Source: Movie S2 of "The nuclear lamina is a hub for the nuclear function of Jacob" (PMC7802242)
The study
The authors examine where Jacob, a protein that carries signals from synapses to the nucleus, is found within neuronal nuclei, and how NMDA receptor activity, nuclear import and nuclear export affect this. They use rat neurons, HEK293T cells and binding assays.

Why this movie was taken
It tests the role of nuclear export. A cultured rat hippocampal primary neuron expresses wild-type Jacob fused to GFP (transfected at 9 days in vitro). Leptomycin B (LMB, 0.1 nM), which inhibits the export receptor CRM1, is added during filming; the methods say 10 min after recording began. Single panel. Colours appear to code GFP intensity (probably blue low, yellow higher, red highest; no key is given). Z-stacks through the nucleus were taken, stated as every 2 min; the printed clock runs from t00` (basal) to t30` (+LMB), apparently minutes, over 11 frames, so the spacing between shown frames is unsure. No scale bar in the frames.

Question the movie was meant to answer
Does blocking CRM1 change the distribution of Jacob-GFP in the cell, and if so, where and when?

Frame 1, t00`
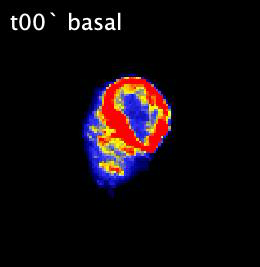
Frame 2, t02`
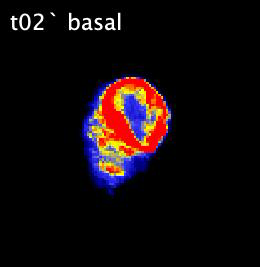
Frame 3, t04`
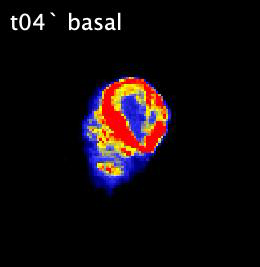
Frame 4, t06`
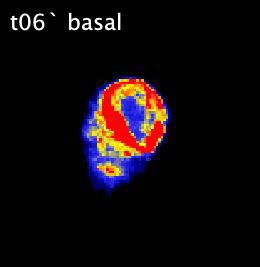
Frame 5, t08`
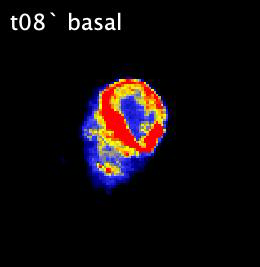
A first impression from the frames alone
Ring and cytoplasmic patches vanish together, as if they were one membrane-associated Jacob pool. Seen: from t00` to t14` the thick soma-facing band merges into patchy perinuclear signal, and a separate patch deeper in the soma keeps its place. By t18` all of them have gone, leaving diffuse cytoplasm. The filled nucleus also ends inside the former band, so part of the band lay outside the nucleoplasm. Established: Jacob carries an N-myristoylation site, and calpain cleavage after NMDA receptor activation has been linked to its release from extrasynaptic sites. Inference: ring and patches could be Jacob on the outer envelope, ER or Golgi, and their shared loss could be release from membranes rather than export block alone. CRM1 inhibition does not obviously predict loss of a distant cytoplasmic patch within minutes.

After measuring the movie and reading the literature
Cell-body patches fade as Jacob fills the nucleus
In the one filmed neuron, bright patches of the messenger protein Jacob outside the nucleus disappear in the same four-minute gap in which its ring around the nucleus is replaced by a filled nucleus, but the movie does not show why, or that ring and patches were one pool released from membranes.

Cause cannot be tested here: there is one neuron, one transition, no vehicle control, no raw z-stack and no membrane marker. What follows is what is seen in that neuron and what is inferred.

Jacob carries signals from synapses to the nucleus. Jacob-GFP first forms a ring around the nucleus, thick on the side facing the cell body, with patchy signal beside it and one separate patch further out. After leptomycin B, which blocks the exporter CRM1, the ring gives way to a filled nucleus. The first reader saw the patches go too and proposed one membrane-bound pool being released.

The shared disappearance is in the pixels. Between t14' and t18' saturated ring pixels fall from 1188 to 42 and bright patch pixels from 62 to zero, and stay at zero in 4 of 4 later frames. But all four cell-body regions measured dim, by 24-44%, not only the patches. Red area and patch brightness were already falling before the drug. The nuclear interior is clearly brighter at t14', when the patch mean is not clearly below its earlier trend. Much of the band's apparent position outside the nucleus vanishes after a 5-7 pixel alignment.

The simplest account is traffic: import continues, export stops, a mobile pool drains into the nucleus, and the ring lets go. The paper puts ring Jacob on the inner face of the envelope and reports ring loss using this movie (Fig 3i). RanGAP1 is a precedent: leptomycin B moves both its cytoplasmic and its pore-bound pools into the nucleoplasm, though the pore-bound pool is slower.

Several measurements go against this account. The change is nearly one step, and afterwards the cell body brightens again while the nuclear interior dims slightly, which steady draining does not predict. Natural Jacob in fixed neurons keeps some rim and patches after the drug. Texture correlation drops to 0.50 at the step and edges soften, so a plane or shape change may have hidden the patches, although outline area did not change at that moment.

Membrane release remains possible but unsupported. Jacob without its lipid is exclusively nuclear in COS-7 cells, so released protein would go there too. Yet locked Ran in HEK cells removes the rim while peripheral signal stays bright, so the pools can part.

Verdict: co-loss seen in one neuron; single membrane pool not supported; low interest. Full stacks of many neurons at one-minute spacing, with vehicle, ER and Golgi markers and the lipid mutant, would decide.

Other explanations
1. Change of plane, projection or cell shape near drug addition explains much of the patch loss, on top of real nuclear filling; about 29%.
FOR: texture correlation 0.50, left outline shift and about 5 px nuclear offset; edge gradients fall at t18' (right nuclear edge 0.214 to 0.161, soma edge 0.060 to 0.034); one-step change; lower readable total.
AGAINST: outline area is unchanged at t18'; much of the gradient drop is expected from dimming alone; losing patches by itself lowers the texture correlation; z-stacks spanned the nucleus, although projection or plane is not stated. Raw stacks are needed to decide.

2. First reader's reading: ring and patches are one membrane pool (outer envelope, ER or Golgi) freed together; about 12%.
FOR: same interval; Jacob is N-myristoylated and the non-myristoylated mutant is exclusively nuclear in COS-7 cells, so freed Jacob should enter the nucleus; EM notes a vesicular structure at the outer membrane.
AGAINST: ring Jacob lies on the inner face by EM, STED and LaminB1 proximity ligation; an export-signal mutation alone removes rim accumulation (Fig 3b); with RanQ69L in HEK cells the rim falls while cytoplasm and cell edge stay bright (Fig 3f), so the pools can separate. Required tests (marker, lipid mutant, calpain or calcium readout) cannot be run.

3. Bleaching or display scaling alone; about 7%.
FOR: slow basal fading, saturated red.
AGAINST: lumen rises while the rest falls; soma later brightens.

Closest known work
Nearest: PMC7802242 (source, opened), same neuron, ring loss and nuclear filling reported; patch loss only visible in Fig 3i.

PMC4624696 (passages opened): in mammalian cell lines, LMB moves cytoplasmic RanGAP1 to the nucleoplasm and reduces or removes it at the pore, the pore-bound pool more slowly. Same: joint loss of a cytoplasmic and an envelope pool under CRM1 block. Differs: protein, envelope site, cells, 20 nM LMB, slower envelope pool, no patches in the passages read.

PMC2253627 (passages opened): Jacob myristoylation, nuclear localisation of the lipid mutant, glutamate-driven import; no LMB passage found.

PMC8662305 (passages opened): calpain release from plasma membrane and CRM1/LaminB1 summary; no link between LMB and release.

PMC3120760 (passages opened): TRIM5alpha, which forms cytoplasmic bodies, gathers in nuclear bodies under LMB.

What is left as new: only that discrete Jacob patches in the soma go in the same interval as the ring, in 1 neuron.

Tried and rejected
Repeated or frozen frames: rejected, all consecutive frames differ. Sideways drift: best soma shift between frames 7 and 8 does not restore texture, r 0.51. 'Band largely outside the nucleus': weakened to 15-21% after alignment. 'Patch leads the ring at t14'': not kept; bright pixels fall (142 to 62) but the mean is under 2 residual sd below trend. Bleaching alone: rejected, lumen rises. Focus test by edge sharpness: inconclusive, because dimming also lowers gradients. First ring and lumen masks broke and were replaced. Positive control: the patch measure finds 142-225 pixels in frames 1-6, where the patch is visible. Searches gave no direct match for LMB and Jacob patches.

